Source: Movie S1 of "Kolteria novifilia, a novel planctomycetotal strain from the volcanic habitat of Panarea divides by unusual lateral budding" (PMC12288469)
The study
The authors isolated a new bacterial strain of the phylum Planctomycetota from a shallow-sea hydrothermal vent area near Panarea Island, Italy, and describe its phylogeny, cell structure, physiology, genome and cell division. Known planctomycetes lack most of the canonical bacterial division genes, and how they divide is poorly understood.

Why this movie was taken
The authors filmed several planctomycetes to compare how they divide. This file shows the model species Planctopirus limnophila, not the new isolate. The cells were filmed live by transmitted light at 100x, either in a microfluidic plate with flowing medium or on an agarose pad; the paper does not say which was used here. The image looks like phase contrast (dark cells, bright halos). No fluorescent marker or stain is described, so the blue and brown tints should not be read as labels. Single panel. A printed clock reads 1 h in the first usable frame and 6 h in the last; the exact frame interval is not given. A white scale bar is drawn, but its length is not stated for the movie.

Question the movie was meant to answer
How do cells of this species divide, and how long does it take?

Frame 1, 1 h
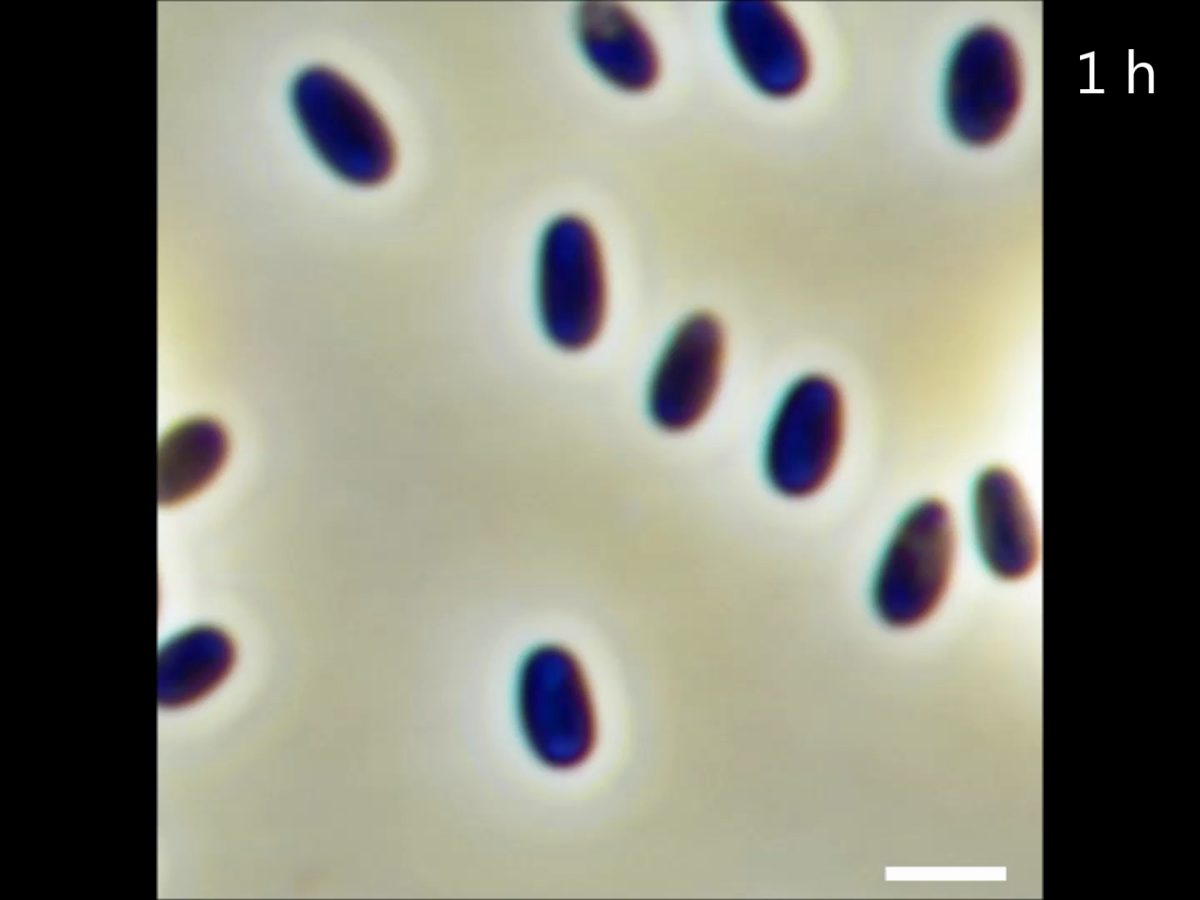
*Planctopirus limnophila* is a planctomycete that, from other work, divides by budding. The mother cell grows a new cell from one pole, instead of elongating and splitting at the middle. Planctomycetes lack FtsZ, the tubulin-like protein that forms the division ring in most bacteria, and in this species several remaining canonical division genes can be deleted without killing the cell. How growth is confined to one pole and how the neck is sealed are therefore open questions. The known life cycle alternates between a flagellated swimming daughter and an attached mother with a holdfast, though neither structure can be resolved here. The movie follows living cells to see where new cell material appears, whether the mother keeps its shape, and how long a daughter takes to separate.

At 1 h the cells are single and apparently between divisions: about a dozen dense ovoids, none with a clear bud or mid-cell constriction. Several, including the middle cell of the central row, taper toward one end, so the two poles already differ in shape, though this doesn't show which one will bud. Paler zones near one pole in a few cells may reflect enlarged periplasm or less dense cytoplasm, but tilt or focus could also produce them.

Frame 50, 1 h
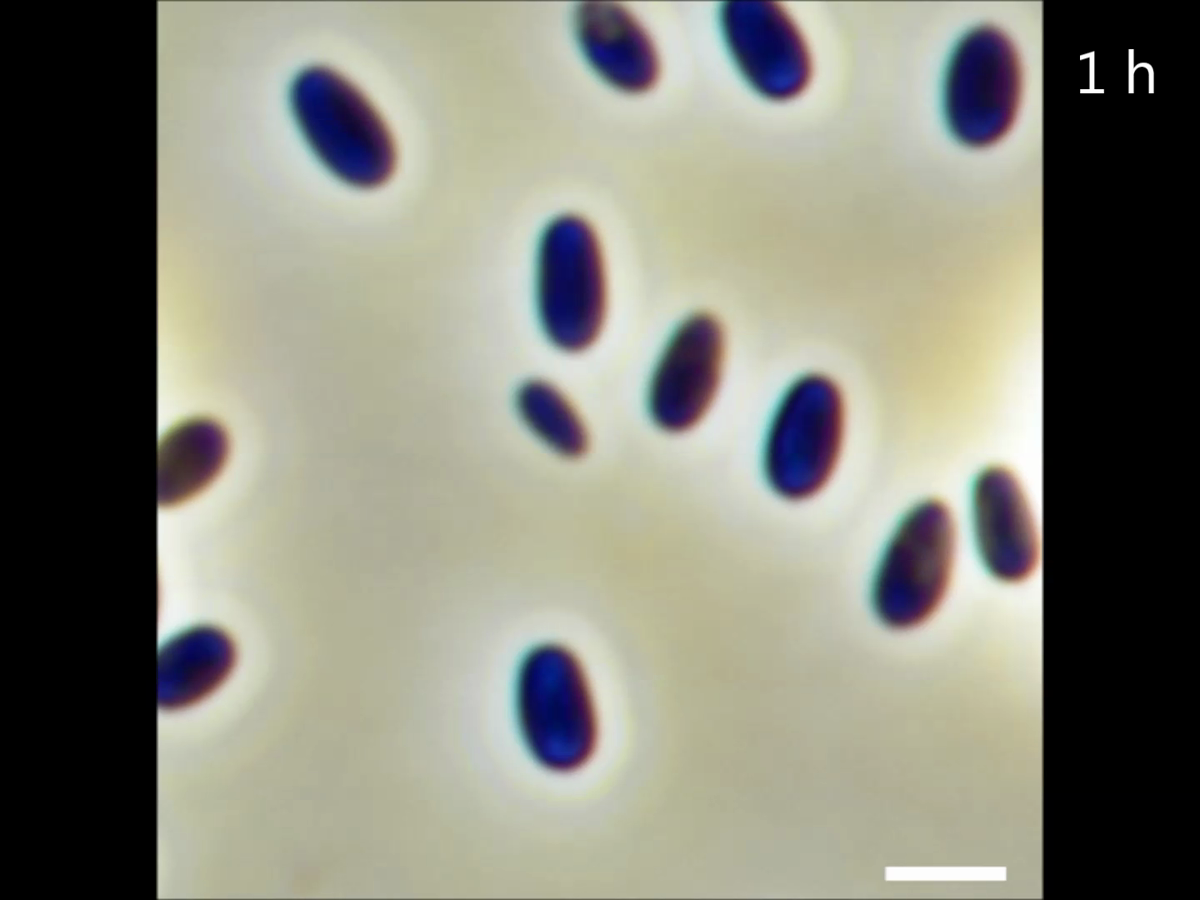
A small free cell has joined the residents, and it was not made here. It lies just beyond one end of the upright cell at the start of the central row, fully formed, where moments earlier there was only open medium. That neighbour grew no bud, and budding could not yield a separate cell so abruptly, so the newcomer must have travelled in. It is roughly two-thirds as long as the residents and slimmer, which fits a recently released daughter. In this species daughters are known to be flagellated swimmers that disperse before settling, so it probably swam in, though drift or flow could also have carried it. A single view cannot show whether it has attached.

The residents stay in place with no bud or constriction, as expected of anchored cells, but several are slowly growing: the upright, third and lone cells have gained about 3 to 6% in estimated volume since the start. In earlier work on this species, cells enlarge before they bud (PMC6952346), so these may be preparing to divide. Small cells beside larger ones cannot be counted as their offspring unless a connection was seen first.

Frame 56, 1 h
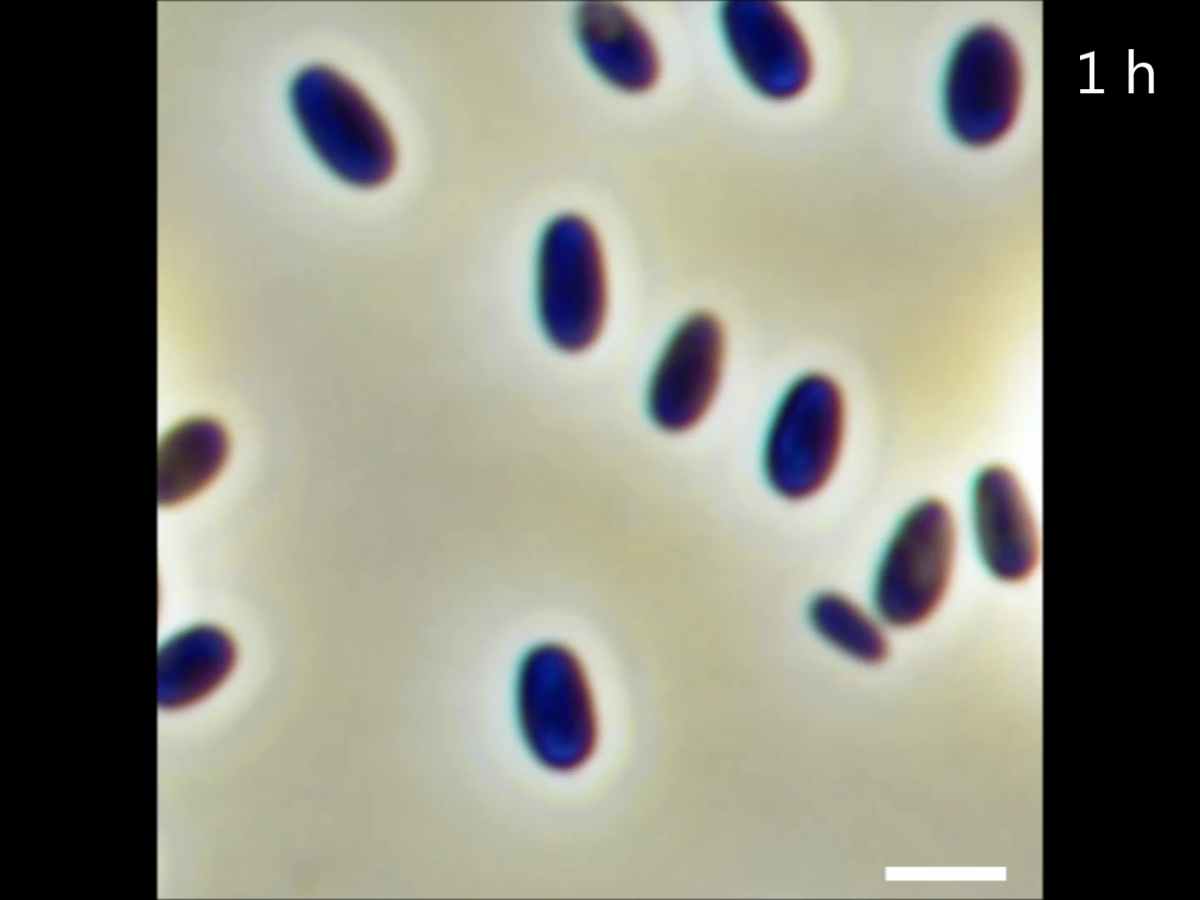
The small cell is still in its motile or free-floating phase. It has left the upright resident and now lies about three resident lengths away, almost touching the broad pole of a cell near the far end of the row. Its size and slim shape are unchanged, so this is most likely the same individual, although the path between was not seen. It therefore had not anchored at its first stop, which settles the earlier question of attachment. Its long axis lies roughly along the line of travel, as expected of a swimmer driven by a polar flagellum, but flow could also carry and align it.

The residents hold their positions and show no buds, so they are probably held to the surface, by holdfasts or otherwise. The newcomer's present position beside a pole could pass for a bud in a still image, but its arrival shows it is a visitor rather than that cell's offspring.

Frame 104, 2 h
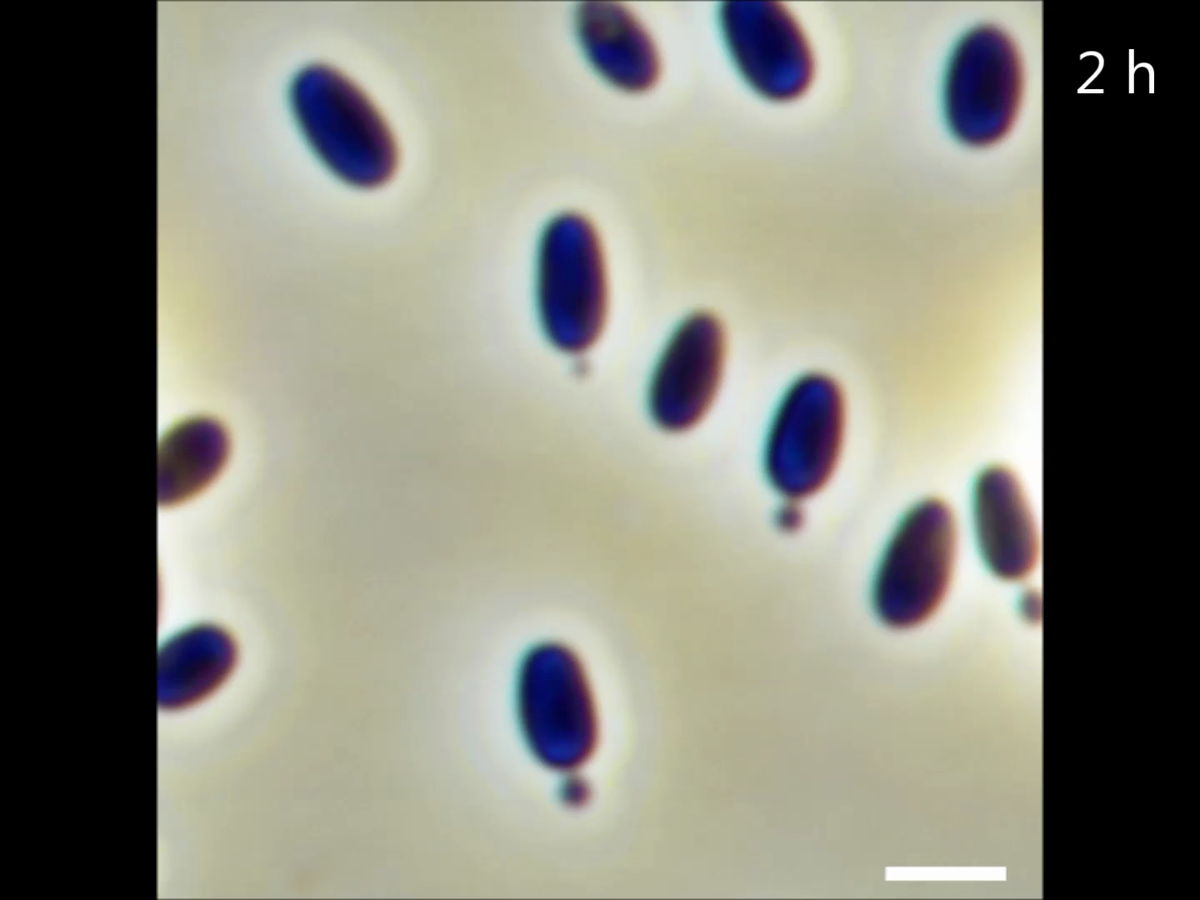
Four residents have begun budding: the lone cell, the upright and third cells of the row, and the one beyond its far end. Each extrudes a small sphere from one pole, joined through a neck far narrower than the mother. The buds begin as faint specks and become larger and denser at the same pole, so they are growing in place rather than arriving like the visitor, which has gone. The mothers keep swelling slightly until their buds appear: the lone, third and upright cells peak about 5 to 8% above their starting volume, then level off while the bud is still a speck. In earlier work this species likewise forms its bud at the peak of cell size (PMC6952346), so reaching a certain size may help to trigger budding. Bud growth is probably fed by local envelope synthesis, with cytoplasm passing through the neck.

The lone and third cells start first and the upright cell last, a close but imperfect timing that suggests similar cell-cycle stages. All four buds point roughly the same way. Perhaps flow has aligned these cells with their free poles downstream, but no holdfast is visible to test this. The DNA cannot be seen, so when the chromosome enters remains unknown.

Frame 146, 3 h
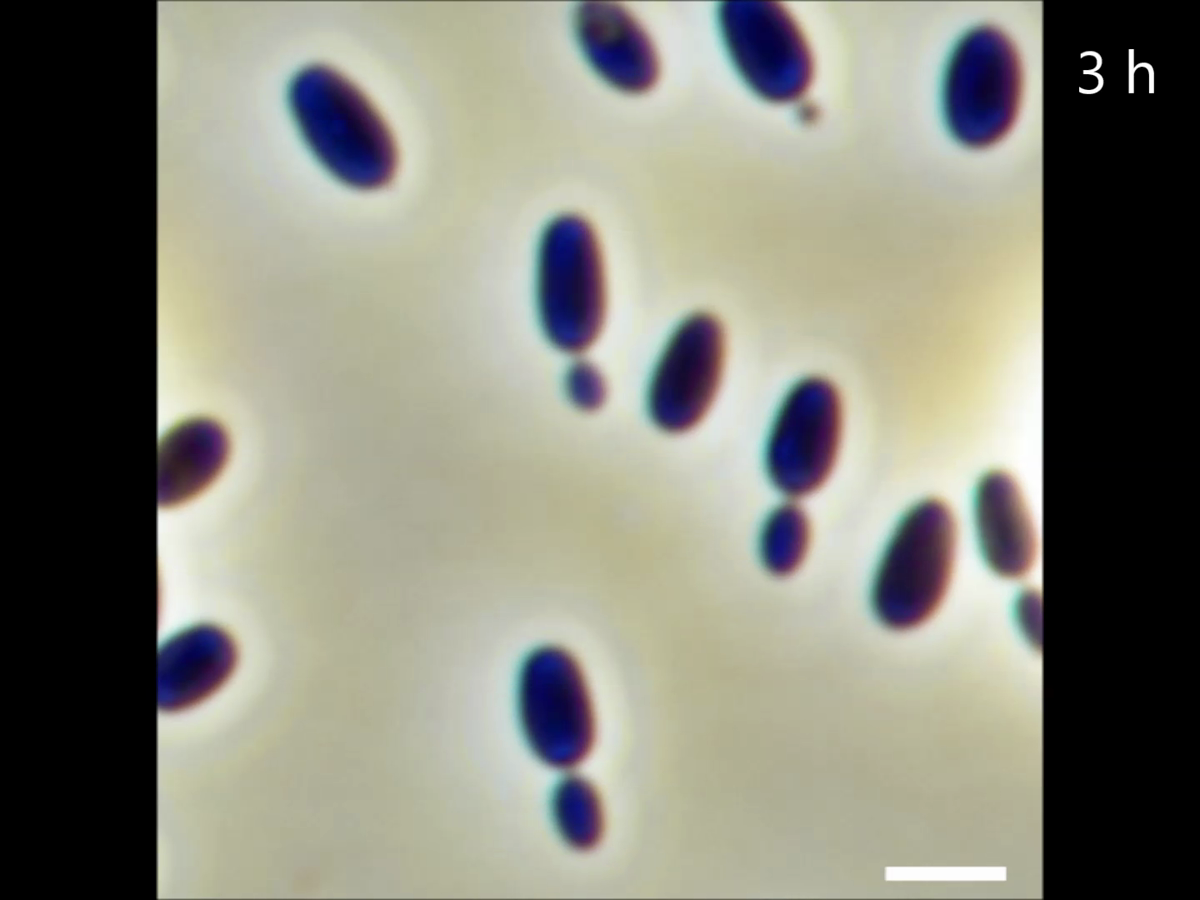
The four mothers are now giving up their own volume as their buds fill. The lone and third cells' buds first swell as spheres, then lengthen roughly along the mother-bud axis, reaching about 60% of the mother's length. The upright cell's bud follows the same sequence but lags, so timing differs while the order is shared. The switch suggests that the bud's envelope growth has become directional, though its insertion zone is unresolved.

The lone and third cells' buds gain roughly tenfold in volume in about 40 minutes by the clock, and each of these mothers shrinks by about a sixth. For each pair the loss nearly equals the bud's gain, so mother plus bud stays almost constant; a focus change is unlikely, because unbudded neighbours do not shrink. The mother therefore probably fills the bud with existing cytoplasm through a still-open neck, while new envelope encloses it. Shrinkage of the mother after bud formation has been reported for this species (PMC6952346). Whether the chromosome has passed cannot be seen.

A fifth mother, at the field's edge, now starts a bud from one pole, pointing broadly the same way as the others. Several neighbours remain unbudded, so the population is only partly synchronous. No visible daughter has separated.

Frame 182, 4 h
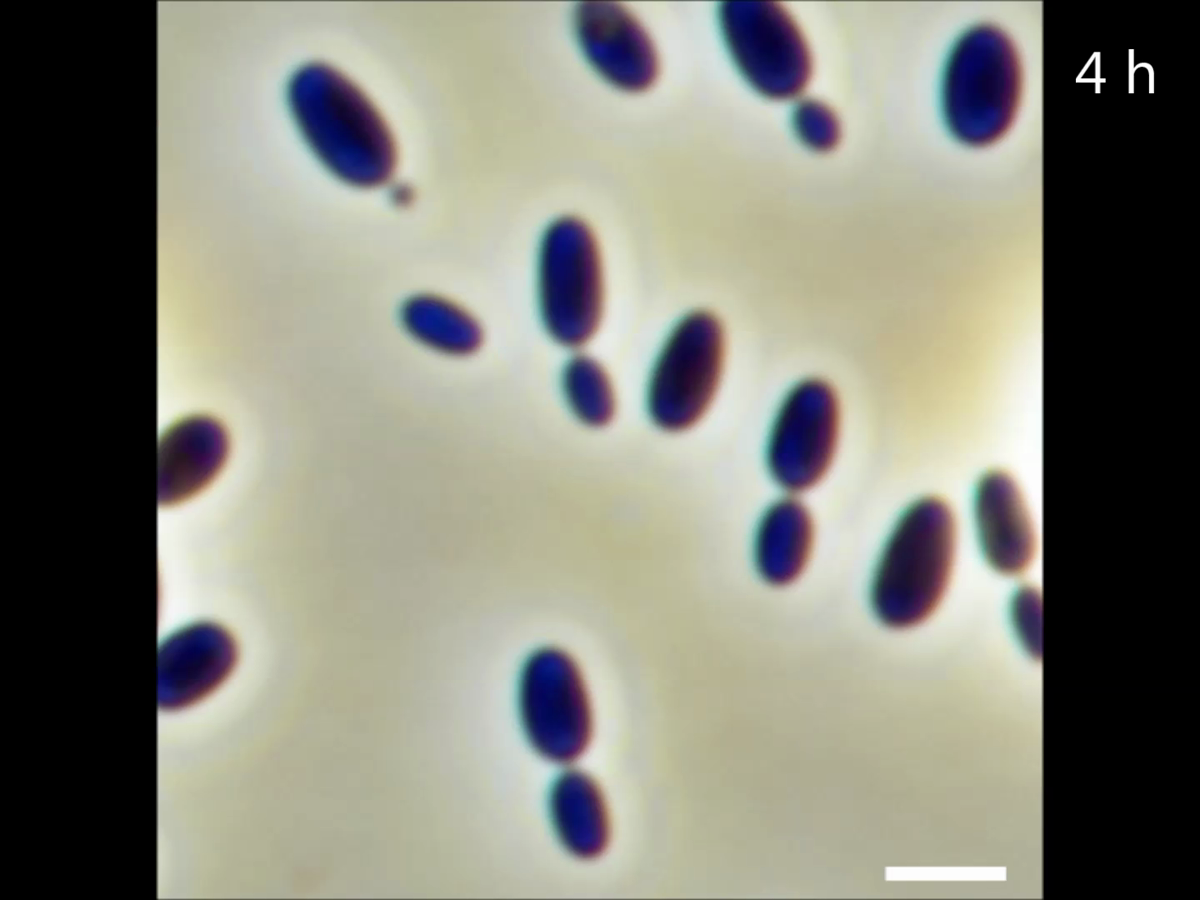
The budding mothers continue to empty into their daughters. The buds of the lone and third cells keep lengthening and widening, reaching roughly three-quarters of the mother's length, but their proportional growth is slower than in their round phase. The later bud on the upright cell continues to elongate.

These three mothers lose a further 15 to 18% of their volume, becoming both shorter and narrower, and now stand about 25 to 30% below their size when the buds appeared. The lone and third mothers' losses match their buds' gains almost exactly; the upright's slightly exceeds its bud's. The unbudded cell among them meanwhile grows by a few percent, so a focus change is an unlikely explanation. Most of the daughter's early volume therefore probably comes from the mother's cytoplasm, moved through the neck, rather than from net growth during budding.

The fifth mother's bud grows from a speck into an oval, and a sixth mother, a long cell beyond the upright end of the row, starts one at its tip, so the sequence repeats.

A free cell the size of an advanced bud appears near the upright cell. Every visible bud remains on its mother, so it most likely arrived from elsewhere. No separation has been seen yet.

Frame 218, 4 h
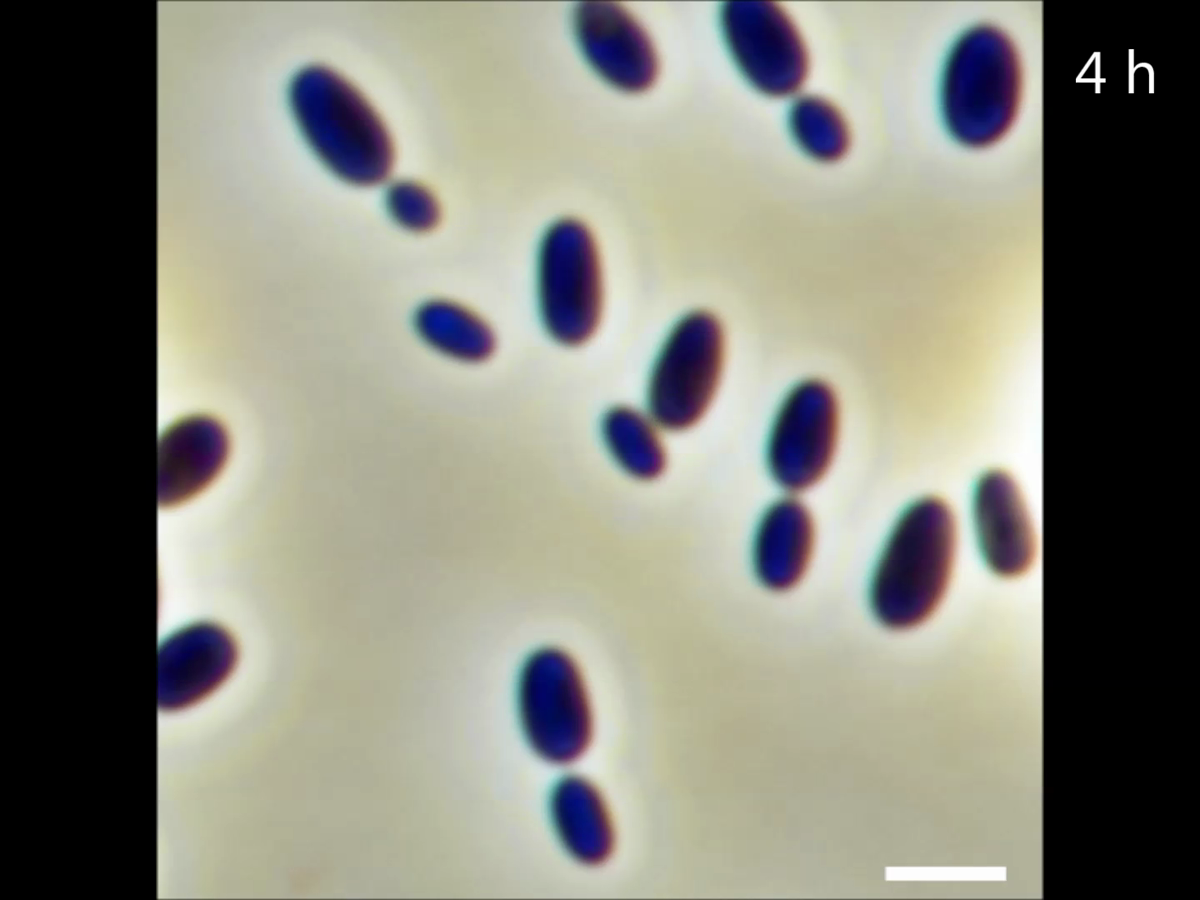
Two mothers now release their daughters, the first separations in this movie. The daughter of the cell beyond the row's far end goes first, moving off along the field edge and out of view. Later the upright cell's daughter leaves and comes to rest against the tip of its unbudded neighbour, where it could be mistaken for that cell's bud. Both mothers stay in place and remain intact, so the neck must have been cut and sealed without dividing the mother's body; what closes it is unresolved. Swimming or flow could have carried the daughters away.

From first visible bud to release took roughly two hours by the coarse clock. The upright cell budded last of the first four, yet releases a smaller daughter while the larger buds of the lone and third cells remain beside their mothers. Bud size or age alone therefore does not set release; chromosome transfer or neck closure may.

The fifth and sixth mothers' buds grow, the sixth's from speck to small oval, repeating the earlier sequence.

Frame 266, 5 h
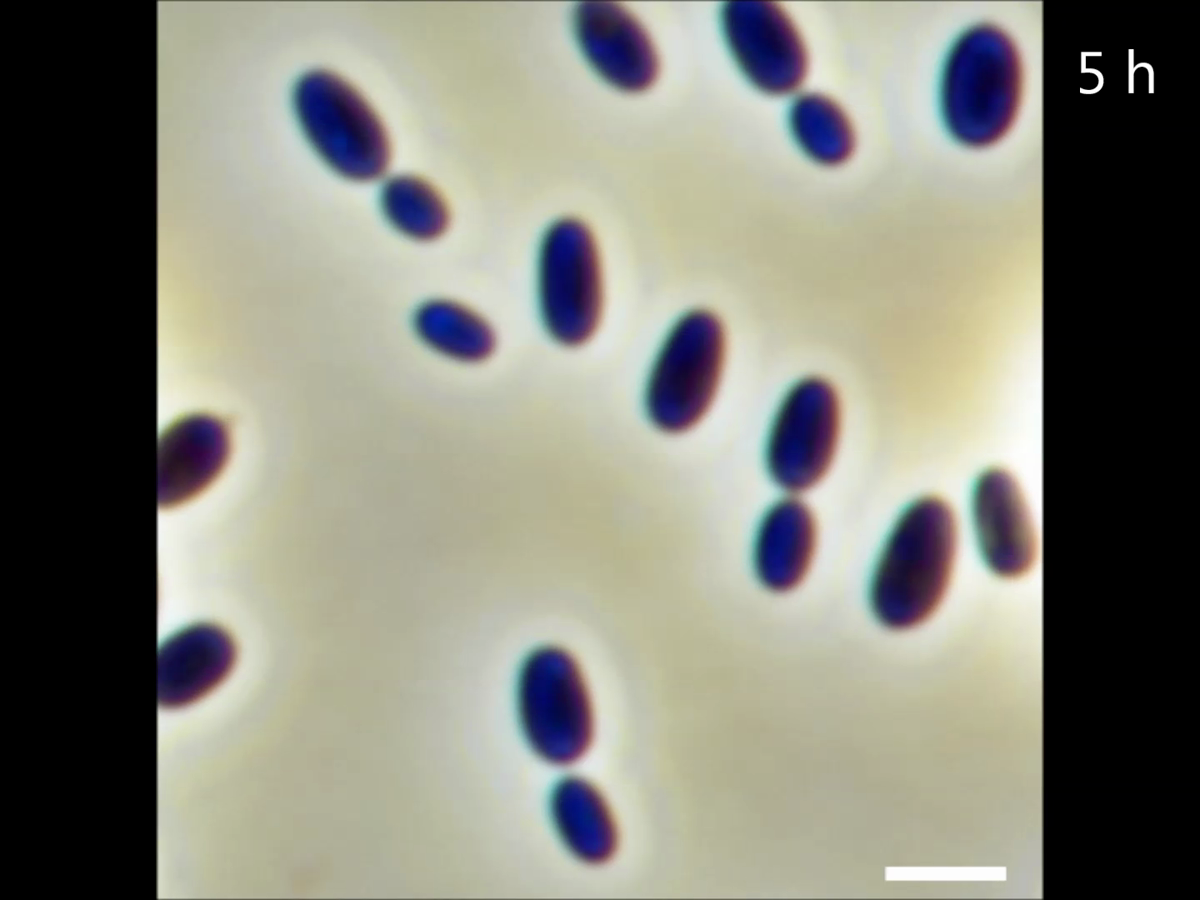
The released daughter is dispersing while the mothers stay in place. The daughter resting against the upright cell's unbudded neighbour leaves and exposes that cell's smooth, intact pole, confirming it was a visitor rather than a bud. A similar free cell then appears briefly in open medium beyond the row and vanishes. It is probably the same daughter, but its route was not seen, so swimming and flow both remain possible. The other small free cell, beside the upright cell, holds its position and orientation, suggesting that it has settled.

The sixth mother's bud doubles in volume while that mother shortens by almost a tenth and loses about a fifth of its volume, repeating the transfer from mother to daughter. The fifth mother's bud grows more slowly. The lone and third mothers have changed phase: they no longer shrink and have regained about 5% in volume, while their daughters barely enlarge yet stay beside them. Net filling of these daughters has therefore nearly stopped, perhaps because the necks have closed, although this cannot be seen. Growth and release appear to be separate steps.

The two mothers that released daughters show no new bud. The upright one has not yet regained its lost volume, so it may need to regrow, or to replicate DNA, first.

